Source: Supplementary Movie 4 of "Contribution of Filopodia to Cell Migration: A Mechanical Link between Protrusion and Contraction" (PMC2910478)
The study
The authors film live B16F1 mouse melanoma cells expressing pairs of fluorescently tagged cytoskeletal proteins, to follow filopodia during migration. They use "filopodia" for all peripheral parallel actin bundles, including microspikes and retraction fibres, and call them stationary or lateral (moving sideways relative to the leading edge).

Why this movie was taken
It is part of the work on myosin II, a force-generating motor, and filopodia. The cell is untreated, transiently co-transfected with mCherry-actin (red) and myosin II-GFP (green), on glass coated with 5 µg/ml laminin. Single panel, both channels merged; yellow or orange means overlap. Widefield fluorescence, 100x oil objective, 37 °C, one image every 30 s. No clock or scale bar is visible in the frames supplied.

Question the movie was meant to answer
Where is myosin II relative to the actin bundles at the cell front, and how do the two change as the cell moves?

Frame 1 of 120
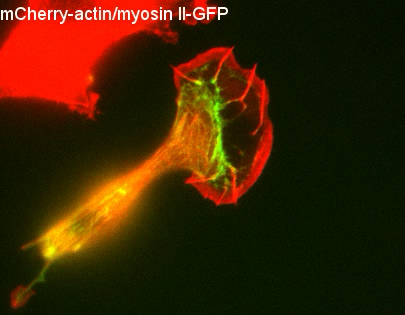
This melanoma cell is polarised for migration, with actin assembly and myosin II contractility in separate zones. In such cells, actin polymerising against the membrane pushes the lamellipodium forward, and bundles form within that network. Myosin II assembles into bipolar filaments farther back, where it pulls on and reorganises actin, and its tension helps bring up the rear. The experiment asks how myosin II meets the bundles, and whether the two change together as the cell moves.

The front is a broad fan rimmed by a dense mCherry-actin lamellipodium with almost no detectable myosin II. Myosin II-GFP is concentrated in a ragged band across the base of the fan, behind a zone sparse in both proteins. Several bundles run from the edge inward, and some have their inner ends at this band, where the two markers overlap; their outer parts are nearly all actin. One bundle lies almost along the edge and another joins a curved loop, so they may be moving sideways or being bent by contraction, which one frame cannot decide. Behind the neck, both proteins fill the elongated body, though its thickness exaggerates overlap in widefield. A thin tether still links the rear to a small actin-containing patch, probably a remaining attachment.

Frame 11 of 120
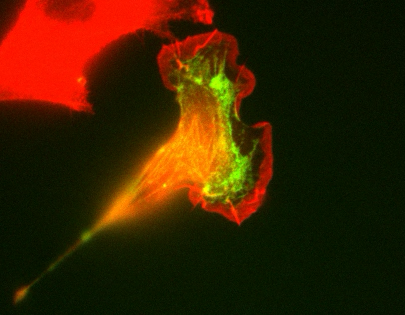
The cell is bringing up its rear while its front divides into two protrusions. Over about five minutes the body shortened and its blunt, myosin-rich rear moved forward and narrowed into a cone. A side fibre at the rear disappeared while the tether lengthened to the patch left behind, so that patch is still a working attachment. Rear contraction probably drives this, helped by loss of adhesion.

At the front, the lamellipodium was lost where one bundle lay along the edge. That bundle ended up bordering a deepening notch, which fits inward pulling or loss of protrusion better than simple sideways sliding. The notch margin became a thin arc carrying both markers. Other long bundles shortened or disappeared as myosin II-GFP extended along inner bundles and its band thickened into two meshworks, one behind each lobe. Myosin may be gathering and compacting bundle actin there, though disassembly could contribute. The lobe rims remain actin-rich with little myosin, and the lower lobe retracted and ruffled before extending again.

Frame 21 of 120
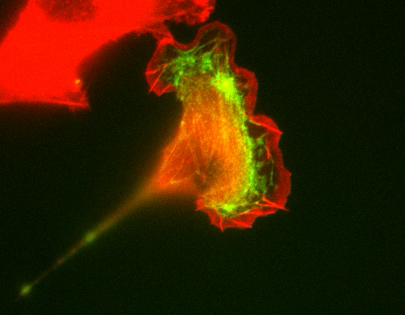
The cell is rebuilding a single broad front: over about five minutes actin-rich lamellipodium spread from both lobes and nearly closed the notch, so the split was temporary. Regrowth was not smooth; the lower lobe's rim first thickened, probably ruffling, then flattened into a wide sheet and pushed on. As the lower front advanced, myosin II-GFP followed. The two meshworks are now joined by a stronger band, and new myosin clusters and strands have appeared ahead of it in the formerly sparse zone. This fits fresh filament assembly behind the advancing edge, although clusters shed from the band could contribute.

Along the lower margin, a bundle lies nearly parallel to the edge, with myosin on its inner part and actin alone toward its tip, which suggests that bundles acquire myosin from their inner ends.

The upper lobe became indented facing the neighbouring cell, whose process lies close by. At the rear, the body drew further forward and its cone thinned into the tether; the patch crept inward and lost actin relative to myosin, probably a weakening attachment.

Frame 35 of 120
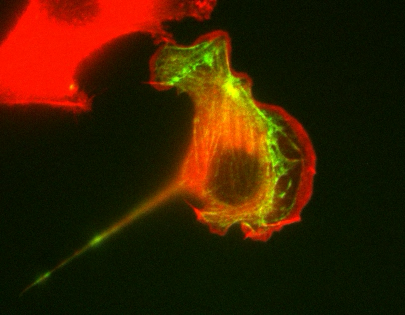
The cell is favouring its lower front, and bundles there are passing from actin-rich spikes into the myosin network. Over seven minutes the lower sheet advanced into a smooth fan. On the way, several bundles leaned together and met at the edge. Myosin II-GFP spread outward along their inner parts as actin-rich tips shortened, leaving myosin-bearing arcs and a Y-shaped strand joined to the band. This supports acquisition from the inner ends; tip disassembly and myosin pulling probably both contribute. One bundle lay nearly parallel to the advancing rim without any loss of front. Within about a minute its arc thinned and broke up, and the two brightest myosin clusters in the sparse zone condensed along its path, so they probably inherited its myosin. Fainter dots nearby had no visible parent bundle and may have assembled locally.

The upper lobe drew back from the neighbour and its myosin meshwork condensed into an oblique cable, probably by contraction. Straight fibres became clearer in the body around a growing dark area, probably the nucleus beneath a thinning cell.

At the rear, the myosin-rich patch slid inward along the tether while the tether's tip barely moved, so the hold on the laminin now lies at the tip rather than at the patch.

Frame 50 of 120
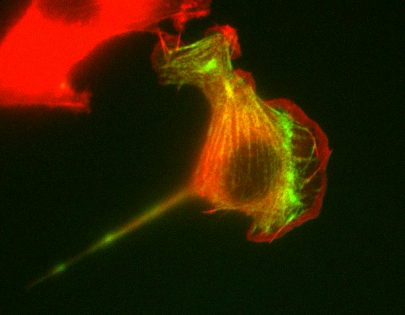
The cell is gathering its frontal myosin into one contractile band while actin keeps the lower edge advancing. Over seven and a half minutes, the scattered myosin II-GFP clusters gave way to a dense, nearly continuous strip at the base of the lower fan. The two brightest clusters slid inward for about a minute, as inward actin flow would carry them. They then stayed nearly still over the glass while the band advanced and filled in around them. Flow therefore explains only part of the gathering; growth of the band itself, probably by new filament assembly, is needed too.

Ahead of this strip, actin-rich bundles repeatedly formed in the lamellipodium, leaned over and appeared to pass inward. One that lay along the upper part of the edge was probably the source of the curved arc now behind the rim, where both markers overlap; the edge kept advancing past it. Neighbouring strands connect to the band, consistent with bundles becoming myosin-bearing as they leave the lamellipodium.

The upper lobe's oblique cable was temporary: it contracted into a patch, then spread into finer fibres as the lobe re-extended. Actin spikes now reach the neighbour's process, though firm adhesion is unproven.

Body fibres sharpened as the nucleus and lower flank moved forward. The tether's tip crept forward too, so its anchorage is slipping.

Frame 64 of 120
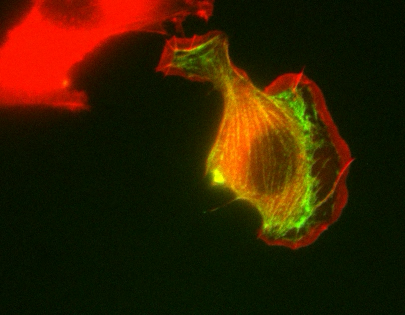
The cell has broken its rear anchorage and pulled the tether in. The tether's tip crept forward, faster over the last two minutes, until its far end released about four minutes into the interval. About half the tether's length recoiled within 30 seconds and the rest within about two and a half minutes. Its myosin patches drew together into a compact rear knob carrying both markers. Stored elastic tension probably drove the fast first recoil, with myosin contraction possibly adding to the slower gathering. The rear flank beside the tether had quickened as the tip began to slip, but did not speed up further at release. The tether was therefore probably not the main restraint on the flank, while a finer side fibre still holds it to the laminin.

At the front, the earlier arc shrank into the myosin band as the rim advanced. Near the upper end, two spikes leaned together and apparently merged. Lower down, a bundle's tip travelled along the edge toward the upper lobe while its inner end stayed at the band, as expected of a lateral filopodium. Myosin overlaps its inner part, whereas its tip is almost purely actin, again supporting acquisition from within.

The upper lobe lost its actin rim as its myosin compacted, then rebuilt it, so its spikes had formed no lasting hold on the neighbour.

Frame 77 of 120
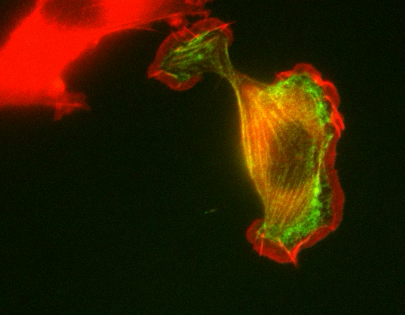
The cell's front has collapsed at its middle and restarted, drawing a lateral bundle back onto its myosin band. Within two minutes, the travelling bundle swung almost parallel to the edge and gained myosin II-GFP along its inner length, while actin thinned ahead of it. Only then did the lamellipodium there make its fastest retreat, to the myosin band, briefly leaving a few actin spikes, probably retraction fibres. Contraction and loss of protrusion or adhesion could both contribute; this repeats the earlier notch.

The notch margin was first a thin, actin-rich line. As lamellipodium regrew across it, arcs carrying both markers remained behind, beside the nucleus. They probably include the old bundle, though the rapid collapse hides its exact fate.

At the rear, the side fibre broke after about three minutes, leaving a fragment on the laminin. The middle of the flank sprang forward at the same time, moving roughly three times faster over the next two minutes than before. Losing this hold probably released it, although the front was collapsing then too. The myosin knob shrank into a smooth edge cable. The upper lobe spread again, its myosin forming fibres while its neck thinned. With protrusion now at both ends, the cell is probably stretching itself between them.

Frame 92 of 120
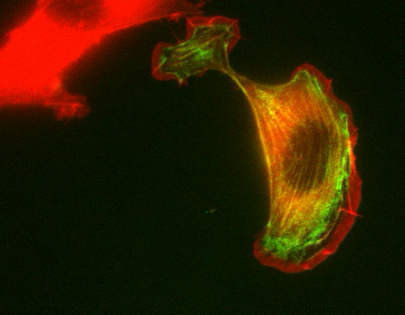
The cell has rebuilt a continuous, crescent-shaped front and turned another set of lateral bundles into myosin-bearing arcs. As lamellipodium filled the former notch, the arcs beside the nucleus drew together and joined a myosin II-GFP band running along most of the front.

Near the lower end, several spikes leaned together and their tips travelled up the leading edge over about four minutes. They met a bundle tilted the opposite way, forming a V whose apex stayed actin-rich while its lower arm overlapped myosin at its inner end. Within another minute and a half the V opened out, leaving two arcs nearly parallel to the edge and a short spike at the old apex. The lower arc now carries both markers, the clearest support so far for lateral bundles becoming contractile arcs. Inward flow and myosin pulling probably both contribute.

The nucleus and the concave rear cable moved forward, thinning the neck into a cord. The upper lobe partly retracted, leaving thin fibres toward the neighbour, so the main front is probably winning.

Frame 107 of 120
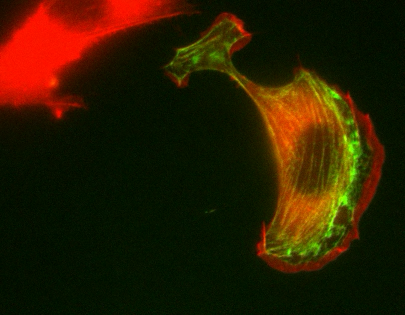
The cell is consolidating its main front, folding lateral bundles into its myosin band. Both arcs left by the V merged with the band within about two and a half minutes. Lower down, a new actin-rich bundle appeared along the edge as the lamellipodium there buckled and shrank back onto it. Over the next two minutes that bundle thinned, lay inward and came to carry both markers, and myosin II-GFP strands then took its place around a sparse gap. The rim beside it soon filled out again, so this was only a brief local loss. The sequence fits conversion into contractile network, although actin disassembly or overlap with existing myosin could contribute.

The middle of the front then bulged forward faster than the band, and fine myosin strands and clusters appeared in the widening space behind the rim. New filament assembly probably contributes, so the band need not depend on old bundles alone. Nearby, short spikes came and went, almost purely actin.

The rear margin and nucleus moved forward, and myosin-bearing fibres across the nuclear region sharpened. The upper lobe narrowed and lost most of its actin rim facing the neighbour, further evidence that the main front is winning, but the neck still holds.

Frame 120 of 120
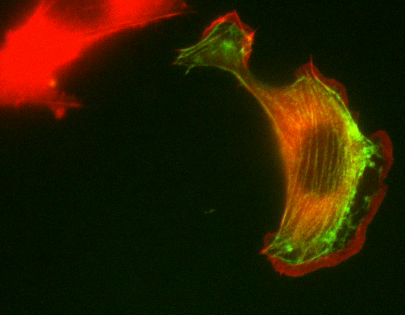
The cell is contracting the upper part of its front after a bundle came to lie along the edge, while the rest advances and then largely pauses. Over the first two minutes an actin-rich bundle settled nearly parallel to the upper rim, and by about four and a half minutes an arc with myosin II-GFP lay there. The rim kept creeping forward throughout that time. In the last two minutes the lamellipodium ahead of the arc largely withdrew, just as myosin compacted into a thick cable bordering a notch. Contraction probably helps, but weaker protrusion or adhesion could come first.

Below the notch, actin assembly carried the rim away from the band for most of the interval. As the notch opened, the middle of the rim stalled and only the lower end still gained. Actin thickened briefly at the apex, as if short bundles had met, then dispersed. Small myosin clusters in the widened sparse zone favour local assembly.

The rear margin moved forward, and the upper lobe lost its lower actin rim, leaving a fine fibre, and drew slightly bodyward. It still made actin protrusions on its far side, and the neck held, so its release is not seen. Across the movie, actin leads protrusion and myosin joins bundles mainly from within.

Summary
This melanoma cell crawls by polymerising actin at its rim while myosin II gathers behind, where its contraction probably remodels actin and helps bring up the rear. The front divided by 5 min and largely rejoined by 10 min. By 17 min the lower front led, and by 24.5 min its myosin formed a nearly continuous band. The rear tether slipped, broke at about 29 min and recoiled by 31.5 min, without a further speed-up of the flank beside it. A lateral bundle then swung along the edge and the middle of the front collapsed. At about 35 min a side fibre broke and the flank sprang forward roughly three times faster. The front had restarted by 38 min. By 45.5 min it was a continuous crescent, and bundles that had formed a V became arcs, one clearly carrying both markers. By 53 min these had joined the band. At 59.5 min the upper front was withdrawing behind a myosin cable while most of the rest had paused. The upper lobe stayed attached by a thin neck, so the competition between protrusions was unresolved.

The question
Partly answered. The location is clear: myosin II is scarce in the lamellipodium and bundle tips, and overlaps actin on inner bundle segments and in the band behind (frames 1, 21, 64). Over time, lateral bundles lean toward the edge, gain myosin from their inner ends and become arcs that join the band (frames 64–77 and 86–97). Cause is not settled. Contraction, inward actin flow and actin disassembly could each contribute. Elsewhere, microspike bundles have been reported to collapse into arcs even with myosin II inhibited (PMC8553091), so myosin on an arc does not show that it made the arc. Some myosin clusters condensed along a former bundle (frames 31–35); others had no visible parent and suggest local assembly. Widefield overlap does not prove binding, 30 s intervals hide exact fates, and this is one untreated cell expressing tagged proteins.

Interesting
First, front loss sometimes followed a bundle lying along the edge (frames 1–11, 64–77, 107–120). It was not the rule: other bundles lay along the edge while the front held or kept advancing (frames 30–35, 46–52). In the last two notches, myosin was already on the bundle or arc before the fastest withdrawal. Such bundles might trigger retraction once they carry enough myosin, or simply become exposed as protrusion fails. The association is weak, the cause uncertain. Cutting bundles by laser, or locally inhibiting myosin, while imaging adhesions faster would test the order.

Second, the upper lobe kept rebuilding actin rims and myosin fibres while its neck thinned to a cord (frames 64–120). It may regulate its cytoskeleton semi-independently, or tension may pass along the neck. The behaviour is clear; autonomy is a guess. Severing the neck, with Rac and Rho activity sensors, would help.

Third, parallel myosin-bearing fibres sharpened across the nuclear region, most clearly after about 48 min, when their contrast was nearly double that at 30–38 min. They could be contractile fibres pressing on or moving the nucleus from above. Alternatively, they could be thin cortical stress fibres beneath it, which in other migrating cells form mainly under the nucleus (PMC7877910). Flattening alone could also make them clearer. I am fairly sure they sharpened, unsure of level and function. Confocal imaging with a nuclear marker, then fibre cutting or LINC disruption, would test this.

